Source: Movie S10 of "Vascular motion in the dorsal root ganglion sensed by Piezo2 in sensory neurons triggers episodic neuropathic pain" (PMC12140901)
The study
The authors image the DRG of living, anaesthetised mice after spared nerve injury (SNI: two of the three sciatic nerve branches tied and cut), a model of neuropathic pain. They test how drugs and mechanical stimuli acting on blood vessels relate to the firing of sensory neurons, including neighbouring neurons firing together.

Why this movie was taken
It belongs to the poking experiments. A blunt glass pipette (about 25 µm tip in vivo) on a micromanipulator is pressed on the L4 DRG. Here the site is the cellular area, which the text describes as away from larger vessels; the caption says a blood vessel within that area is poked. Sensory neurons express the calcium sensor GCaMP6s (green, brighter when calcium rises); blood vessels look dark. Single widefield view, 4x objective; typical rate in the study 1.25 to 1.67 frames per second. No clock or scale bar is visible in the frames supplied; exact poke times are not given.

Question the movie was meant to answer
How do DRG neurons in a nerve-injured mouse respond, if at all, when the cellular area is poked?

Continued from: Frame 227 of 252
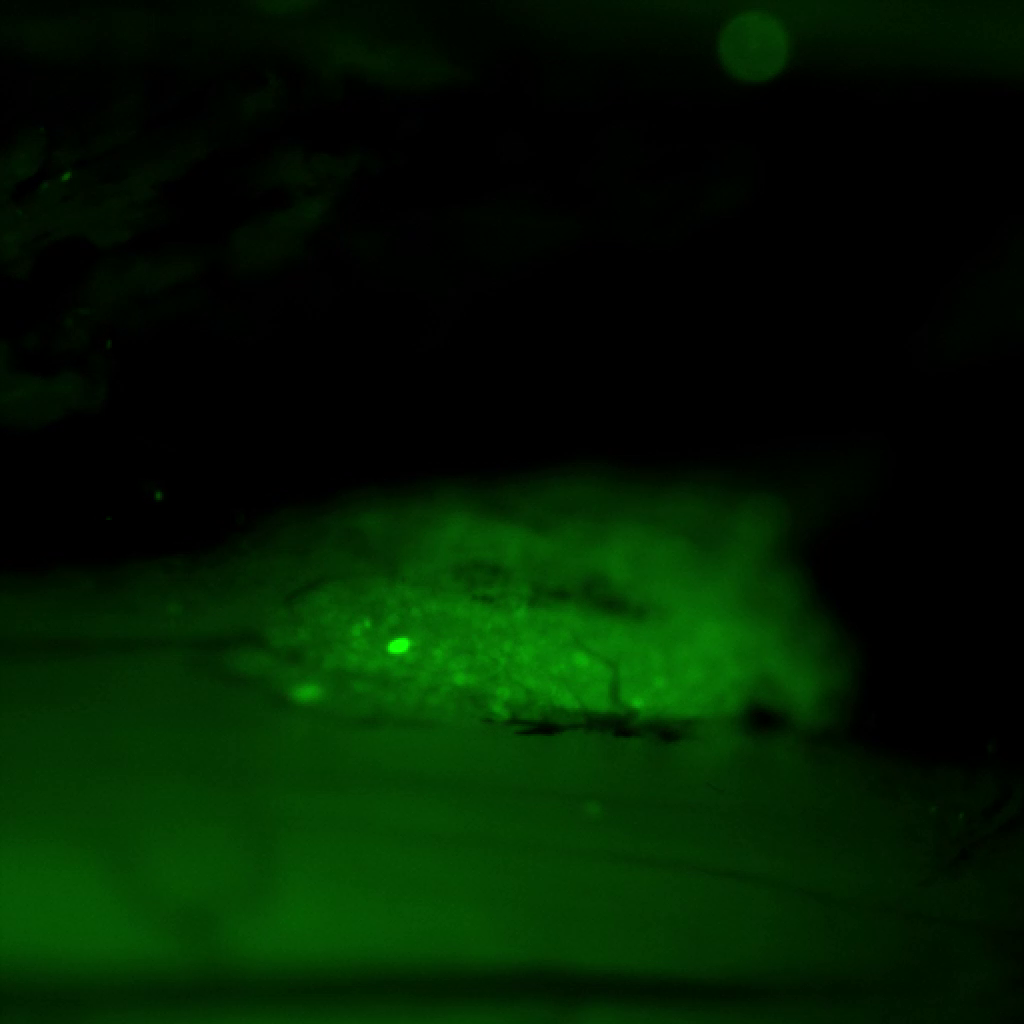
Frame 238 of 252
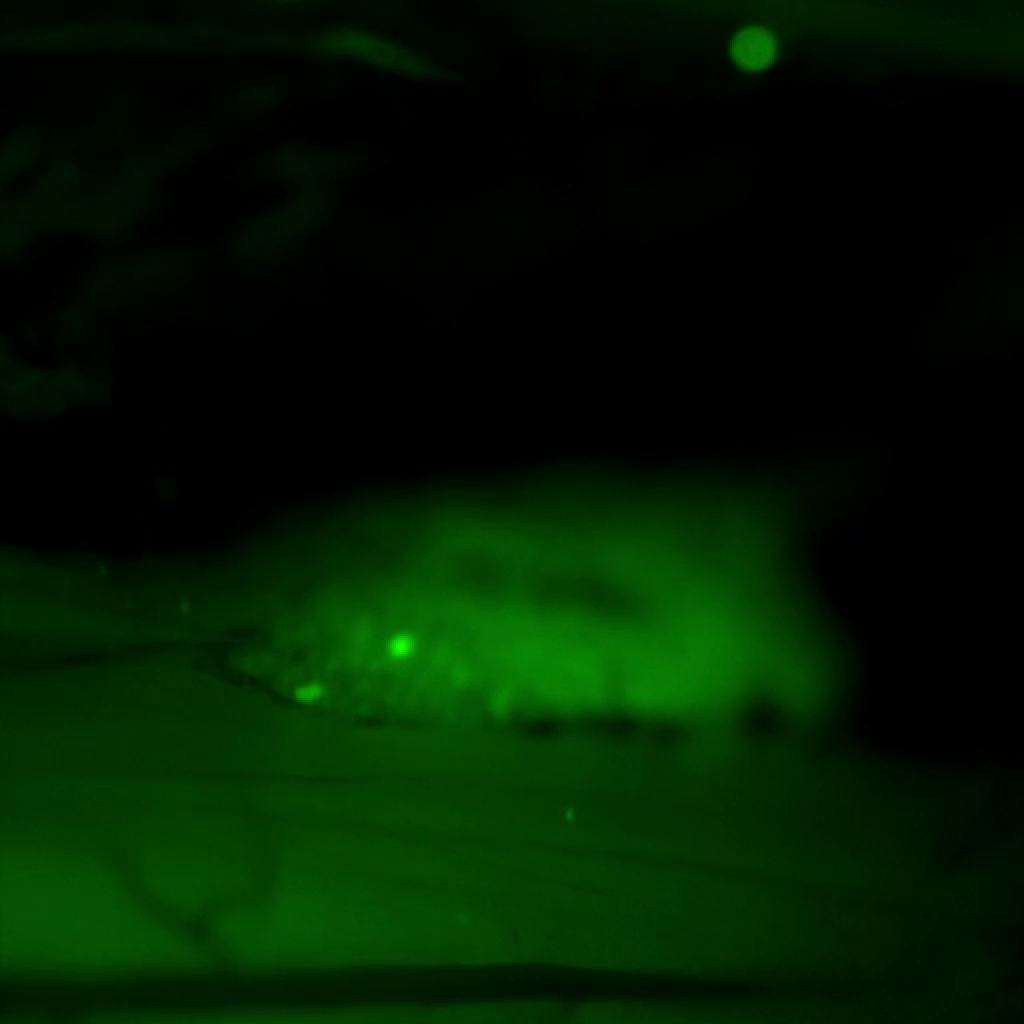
The neurons show no new firing that can be separated from depth in this interval, and the pipette is off the tissue. The somata hold steady at first, and the small soma that can fire repeatedly stays dim. Over about four frames (roughly 2.5 to 3 s at the study's usual rate) the middle somata and small vessel branch then dissolve into a smooth glow as the focal plane drops toward the nerve, while the edge cell, the dark lines around the ganglion's tip and the nerve vessel sharpen. Midway, the edge cell is already crisp while the persistently bright neuron has barely softened, as expected if that neuron lies a little higher in the ganglion. Its later paling into a round disc is spread light, not falling calcium.

The pipette's tapered shaft comes back into focus over the fibre band, pointing at the ganglion's tip, and then blurs at the end as it begins to move or rise. The cellular area stays at its rest position, so it is not yet pressing. The glow does not build afterward, so a large group response is unlikely, but weak firing in single somata could be hidden.

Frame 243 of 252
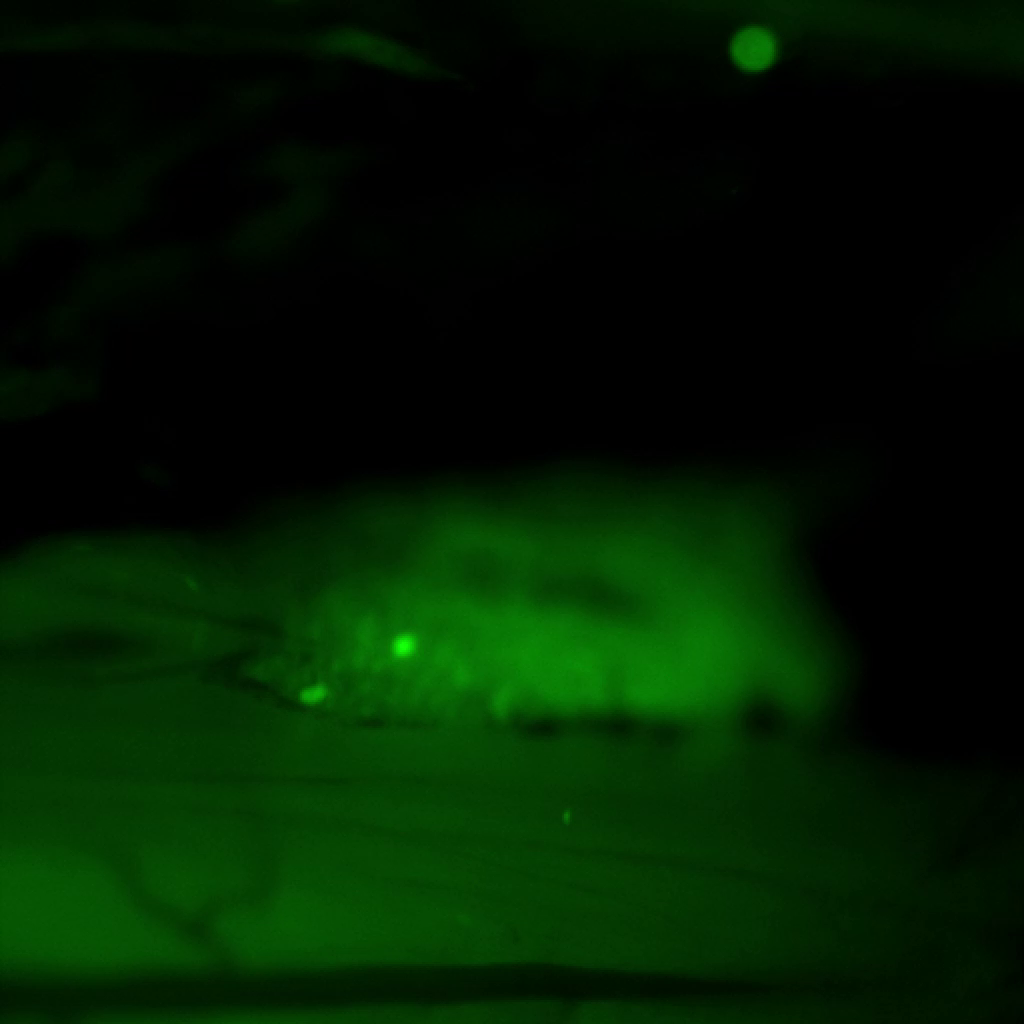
The tissue beside the ganglion's narrow tip is distorted as the pipette moves, yet the neurons show no new calcium response. Over 3 to 4 s at the study's usual rate, slowly at first and then faster, the sharp glass shaft is lost and the fibre band around it seems to bulge away from the main nerve. A dark hollow advances along it between two folds that converge on the tip. The nerve vessel stays in place and equally sharp, so this is local and not a change of focus.

The hollow follows the line of the shaft, so the pipette is probably denting the band. The specks on the band are smeared as they move, however, which firm tissue would not do; part of the bulge may be a lens effect where the glass pulls on the fluid over the ganglion.

Stretch can open mechanosensitive channels in axons, yet the edge cell keeps its signal and the persistently bright neuron does too, even as it shifts slightly away from the tip. A delayed response remains possible, and the middle somata are still too blurred to exclude weak firing.

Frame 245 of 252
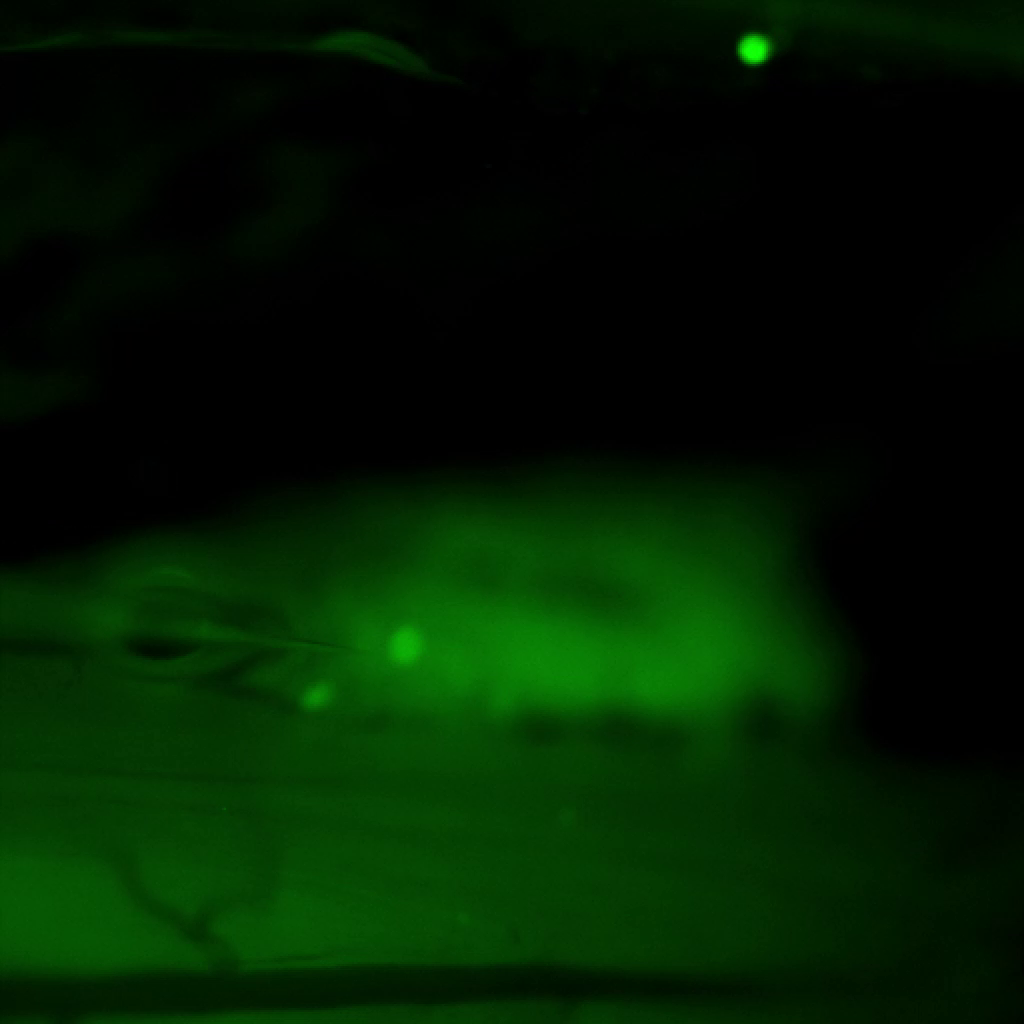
The pipette is now pushed toward the cellular area, and no neuron visibly answers. Within two frames (about 1.2 to 1.6 s at the study's usual rate) its fine tapered end appears beyond the dark hollow and reaches almost to the persistently bright neuron. The hollow tightens into a sharp oval ringed by curved lines and advances toward the ganglion. The bright neuron shifts the same way, away from the narrow tip, so the ganglion is probably being pushed. The rings and a speck drawn into an arc also suggest light bent by the fluid surface around the glass, so the depth of the dent cannot be judged.

The plane of focus drops too: the bright neuron pales into a disc, then the edge cell softens, while the nerve vessel and tissue outside the ganglion sharpen. Their dimming is therefore probably spread light.

This is the closest approach of the tip to the middle of the cellular area so far. The blurred area shows no broad brightening, arguing against a large immediate response, but weak firing in single somata could be hidden.

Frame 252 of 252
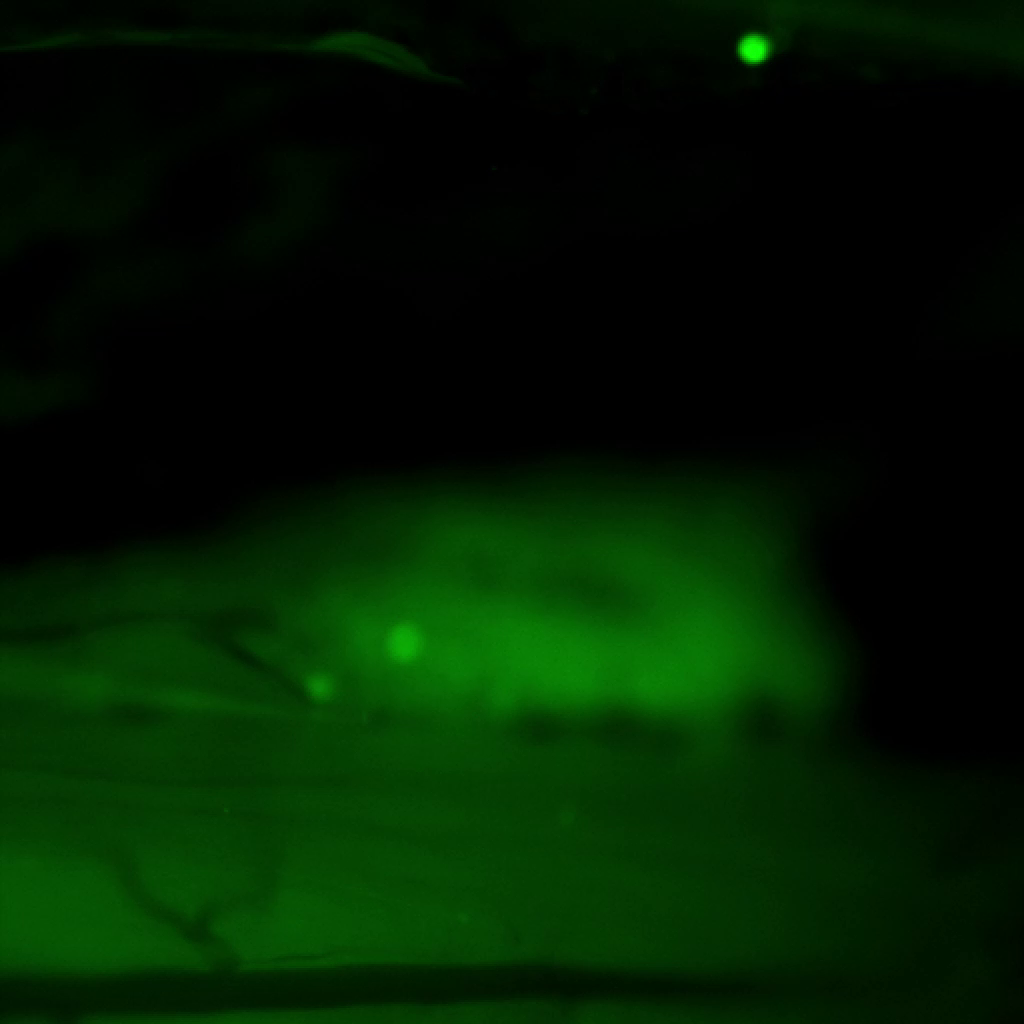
The pipette pulls back and the distorted tissue beside the ganglion's tip relaxes, and the neurons still show no new calcium response. The dark oval and the fine glass tip near the persistently bright neuron hold for about two more frames, then disappear over the next five (roughly 3 to 4 s at the study's usual rate). The folds straighten, and a dark line, a remaining fold or a small vessel, runs to the edge cell. By the end the pale shaft has swung across the fibre band to lie along the nerve-side edge, pointing just past that cell. The nerve vessel stays sharp and in place, so this is local release rather than refocusing, although part of the change may be the fluid surface settling around the glass.

The edge cell shifts, rounds up and loses some light as the tissue under it moves, which fits defocus or cover by other tissue as well as falling calcium. The persistently bright neuron and the cellular glow stay flat through the release. The movie therefore ends without a visible group response, though blur could hide weak firing in single somata, and a later response would be missed.

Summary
DRG somata usually reflect spikes from their axons, and GCaMP6s reports the resulting calcium entry. The movie lasts about 2.5 to 3.4 min at the study's usual rate. The pipette is visible as a tapered shaft that moves between places and pulls or pushes the tissue when it presses: at the ganglion's narrow tip (about frames 15 to 47), at the nerve-side edge (73 to 104 and again 109 to 128), at the tip again (167 to 183 and 197 to 225), and finally toward the cellular area (244 to 247).

One neuron is bright throughout. A second, at the edge, lights up within about three frames (79 to 81) where the pipette is pressing, loses about a third of its light over the next 11 to 14 s, and then stays high even after the pipette leaves. A few small somata fire brief transients, some with the pipette pressing and some without. No cluster forms.

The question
The neurons respond individually, if at all; the movie shows no clustered response to five or six presses. The same study's vessel poke in another injured mouse (Movie S8) recruits roughly twenty or more neighbouring somata that stay bright for many frames, so a group response of that kind would have been obvious here whenever the somata were sharp.

The edge cell is the best candidate for an evoked response, because it lights at the point and moment of contact. Small somata near the narrow tip also brighten soon after presses there (frames 20 to 28, 168 to 182 and 218 to 222), but focus shifts accompany some of these. Other transients have no fixed relation to contact: a soma near the dark vessel at frames 41, 53, 85, 123 and 147, and a tip-side soma at 123, 147, 183, 202, 210 and 219. Spontaneous firing fits them best.

The presses are inferred from shaft and tissue movement, since exact poke times are missing. During the last one the cellular area is blurred, so weak responses could be hidden. The intact-nerve control (Movie S9) shows a similar shaft, but one animal of each kind cannot show what injury contributes.

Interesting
First, the edge cell stays bright for about 100 to 140 s after the poke that revealed it. This could mean prolonged firing or calcium loading from membrane damage; uncovering of an already bright cell remains possible. I am fairly confident that contact and brightening coincide, but unsure of the cause. A membrane-damage dye, a calcium-insensitive reference and electrical recording would separate these.

Second, a small soma fires three times at intervals of about 5 to 7 s while the pipette holds still (frames 201 to 221), and fires at other times without contact. It is probably a spontaneously active afferent. In other work, GCaMP6s reveals spontaneous transients in L4 neurons of inflamed mice, many of them silenced by lidocaine on the nerve [PMC11017743]; the same test here would show whether these spikes start in the periphery or in the ganglion.

Third, the initially bright neuron neither recruits neighbours nor visibly changes. When blurred and unsaturated, its total light agrees within about a tenth at several times up to frame 240, so its calcium is steady at that scale. It could be a continuously firing, calcium-loaded or strongly expressing cell. Unsaturated imaging while blocking sodium channels, plus an injury marker such as ATF3, would help.

